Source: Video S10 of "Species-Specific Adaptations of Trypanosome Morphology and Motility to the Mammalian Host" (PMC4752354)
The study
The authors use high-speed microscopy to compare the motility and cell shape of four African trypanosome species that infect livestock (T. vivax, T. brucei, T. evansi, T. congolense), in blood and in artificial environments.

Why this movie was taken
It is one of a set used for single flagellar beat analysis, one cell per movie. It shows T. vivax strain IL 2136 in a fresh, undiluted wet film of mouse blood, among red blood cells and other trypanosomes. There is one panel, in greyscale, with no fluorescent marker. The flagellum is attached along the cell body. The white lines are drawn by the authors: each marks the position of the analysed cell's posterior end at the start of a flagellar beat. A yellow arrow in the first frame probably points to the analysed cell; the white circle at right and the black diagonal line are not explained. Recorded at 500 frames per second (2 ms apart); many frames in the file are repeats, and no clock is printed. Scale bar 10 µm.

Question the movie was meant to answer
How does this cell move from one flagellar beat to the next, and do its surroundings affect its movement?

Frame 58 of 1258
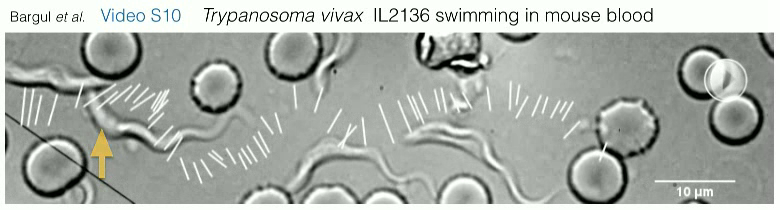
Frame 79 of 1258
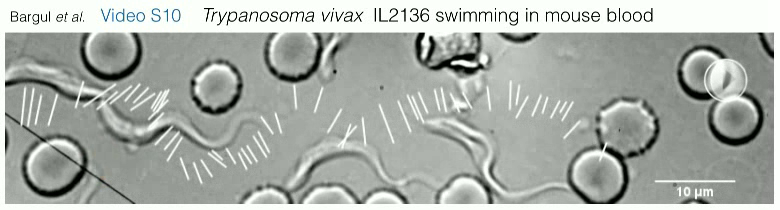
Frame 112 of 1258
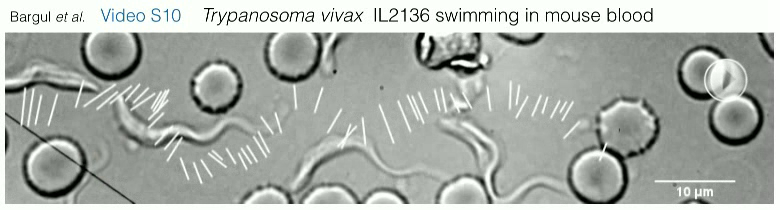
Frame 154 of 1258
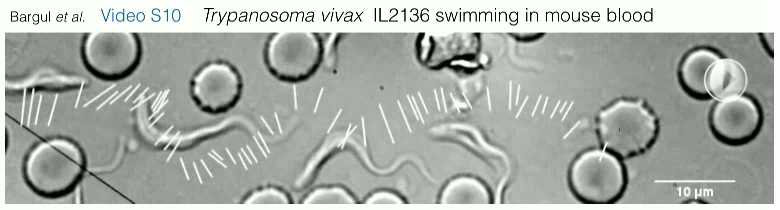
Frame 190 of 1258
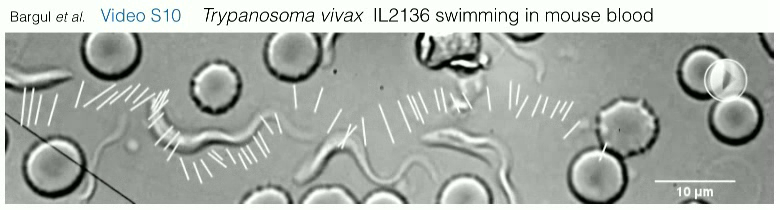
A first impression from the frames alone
Rear curvature flips sides slowly, over many flagellar beats, with long-arc episodes at roughly similar intervals. The frames show the thick rear curved one way around 58-275, the opposite way around 343-549, back again at 652-686, opposite again as a shallow arch around 823-961, and back once more at 1009-1098. Long single-arc shapes fall near 58, 365, 640 and 885, with another arc in the notch between about 1009 and 1132. Gaps are about 250-300 frames, or around a dozen beats of 21-24 frames. The body broadens or shows its bright line near several of the flips. Trypanosomes are known to rotate as they swim. My inference is that a rear with lasting curvature is carried through slow half-turns, so its projected bend reverses. The notes treat these as separate hooks, pauses and rolls; one slow roll cycle could link them and would compete with the idea that tip contact causes the pauses. With about five reversals and uneven intervals, periodicity is only suggestive.

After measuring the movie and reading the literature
A swimming trypanosome's bent rear swaps sides
The bent rear of one T. vivax cell swapped sides five times in about four seconds at uneven intervals, which may show the cell rolling over unevenly, but the rolling itself could not be seen.

Two things should be said first. The test that would decide the cause, seeing which side the flagellum is on, cannot be made in this film, and the proxy available, body width, does not follow the bend (correlation 0.13). The five other movies opened could not test a repeat.

A trypanosome swims by beating a flagellum attached along its body, and is known to roll. The first reader saw that the thick rear of one T. vivax cell bends to one side, then the other. That is confirmed in one traced cell. The rear 9.4 µm was followed in every kept frame, seeded by 50 hand traces. Its bend changes sign five times, at frames 34, 301, 625, 835 and 994, and swings between about -90 and +80 degrees, against 5 degrees of beat-scale jitter. A second cell in the field seems by eye to reverse twice.

The reversals are not uniformly slow and not shown to be rhythmic. Three of four timed transitions took about 1.5-2.3 beats and one about nine. Only two of four intervals contain a held bend, and the time spent at large bends is near that of a smooth oscillation, so 'step-like' is a partial description. Intervals are about 12, 15, 10 and 7 beats. With only the last 34 pixels the pattern is lost.

Uneven rolling of a bent body is my best explanation, at about 55%, and is inferred. With a fixed bend of 80 degrees, four of five crossings imply 32-51 degrees of roll per beat, and the fifth 17; T. brucei rolls 50±10. The average here is only about 16. A bend reversing in plane is not excluded. Three of five flips occur while the front touches another cell or squeezes between red cells, but one body contact brought no flip and chance overlap was not tested. The slow-down blamed on collision begins before the flip at frame 301 and lasts through it, so roll and contact cannot be separated there.

The paper reports rotation and a helical path in general, and warns about tip-based speeds. Figs 4 and 6 show no bend side. In fast-turn frames the tip moves at 30.8 µm/s but a point 9.4 µm ahead at 21.6. One tip burst is mostly tail swing (47 versus 24); two others include real body acceleration (50 versus 44, 52 versus 39). The paper's contact reading is not refuted.

Rotation and bent bodies are known in T. brucei, sparse rolling in sperm. What is left is one uneven trace in one T. vivax cell.

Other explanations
1. In-plane bend reversal without rolling, about 25%. For: no width signal; fast crossings. Against: established rotation in trypanosomes. Not excluded.
2. Contact alone bends the rear over, about 15%; contact could also trigger a roll. Contact or squeezing of the front is seen at 3 of 5 flips: tip over a second trypanosome at f301, crossed flagella at f625, between two red cells at f994. At f34 a neighbour lies beside the rear; at f835 the body passes debris. But contact with a red cell at about f385-412 brought no reversal, and contacts are too common for a contact-free baseline. No test of chance overlap was run.
3. Rear following a curved track, or tracing error, about 5%. The 9.4 µm point takes a flatter path than the tip.
Roll versus contact as the cause of pauses cannot be separated: the slow-down begins by about f220-240 with the bend constant, but the body is still slow (4 µm/s) at about f310, through the flip, while the tip moves at 26.

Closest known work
Nearest, opened in passages: PMC3499580, T. brucei rotates 50±10 deg per beat, 2.8 Hz, 8±2 beats per turn, with a helical body path; it also discusses an older model with reversal after 180 deg. Same: a rolling body. Differs: steady one-way roll, T. brucei. Left as new: only an uneven bend-side trace in one T. vivax cell.
Source PMC4752354, opened: rotation and helical path as the source of tip-speed fluctuation; no bend-side trace.
PMC12136433, opened in passages: 2.7 Hz rotation and 'banana-like' bent T. brucei giving a helical path.
PMC4288712, opened in passages: simulated bow-shaped rotating T. brucei.
PMC5308837, opened in passages: chiral shape and longitudinal rotation in T. brucei.
PMC3116898, opened in passages: bent versus straight cells.
PMC4354980, opened in passages: sparse rolling in mouse sperm abruptly changes the path.
PMC4667638, listing only: sperm confined near a surface.
Four searches of open papers; absence elsewhere is not shown.

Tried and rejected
Regular rhythm: not shown (CV 0.30, n = 4). Width coupling: none (0.13; crude measure, disturbed by drawn lines). Beat period from the midline residual: failed (40-59 frames), so beat length rests on the paper's 14 Hz and its plot; a check used 20.9 frames per beat, later revised to 22. Circular-shift test of speed in fast-turn frames: tip excess 11.9 µm/s, no shift as large; body excess 4.3, p = 0.054; one cell, few events, and the tip result is partly geometric since the tip swings during a flip. Flagellum side: unreadable. Other movies: not scorable. My earlier draft said the body matched the tip at 'beat 33' and that the stall ended before the flip; rechecking a check showed both were too simple and they are corrected here.

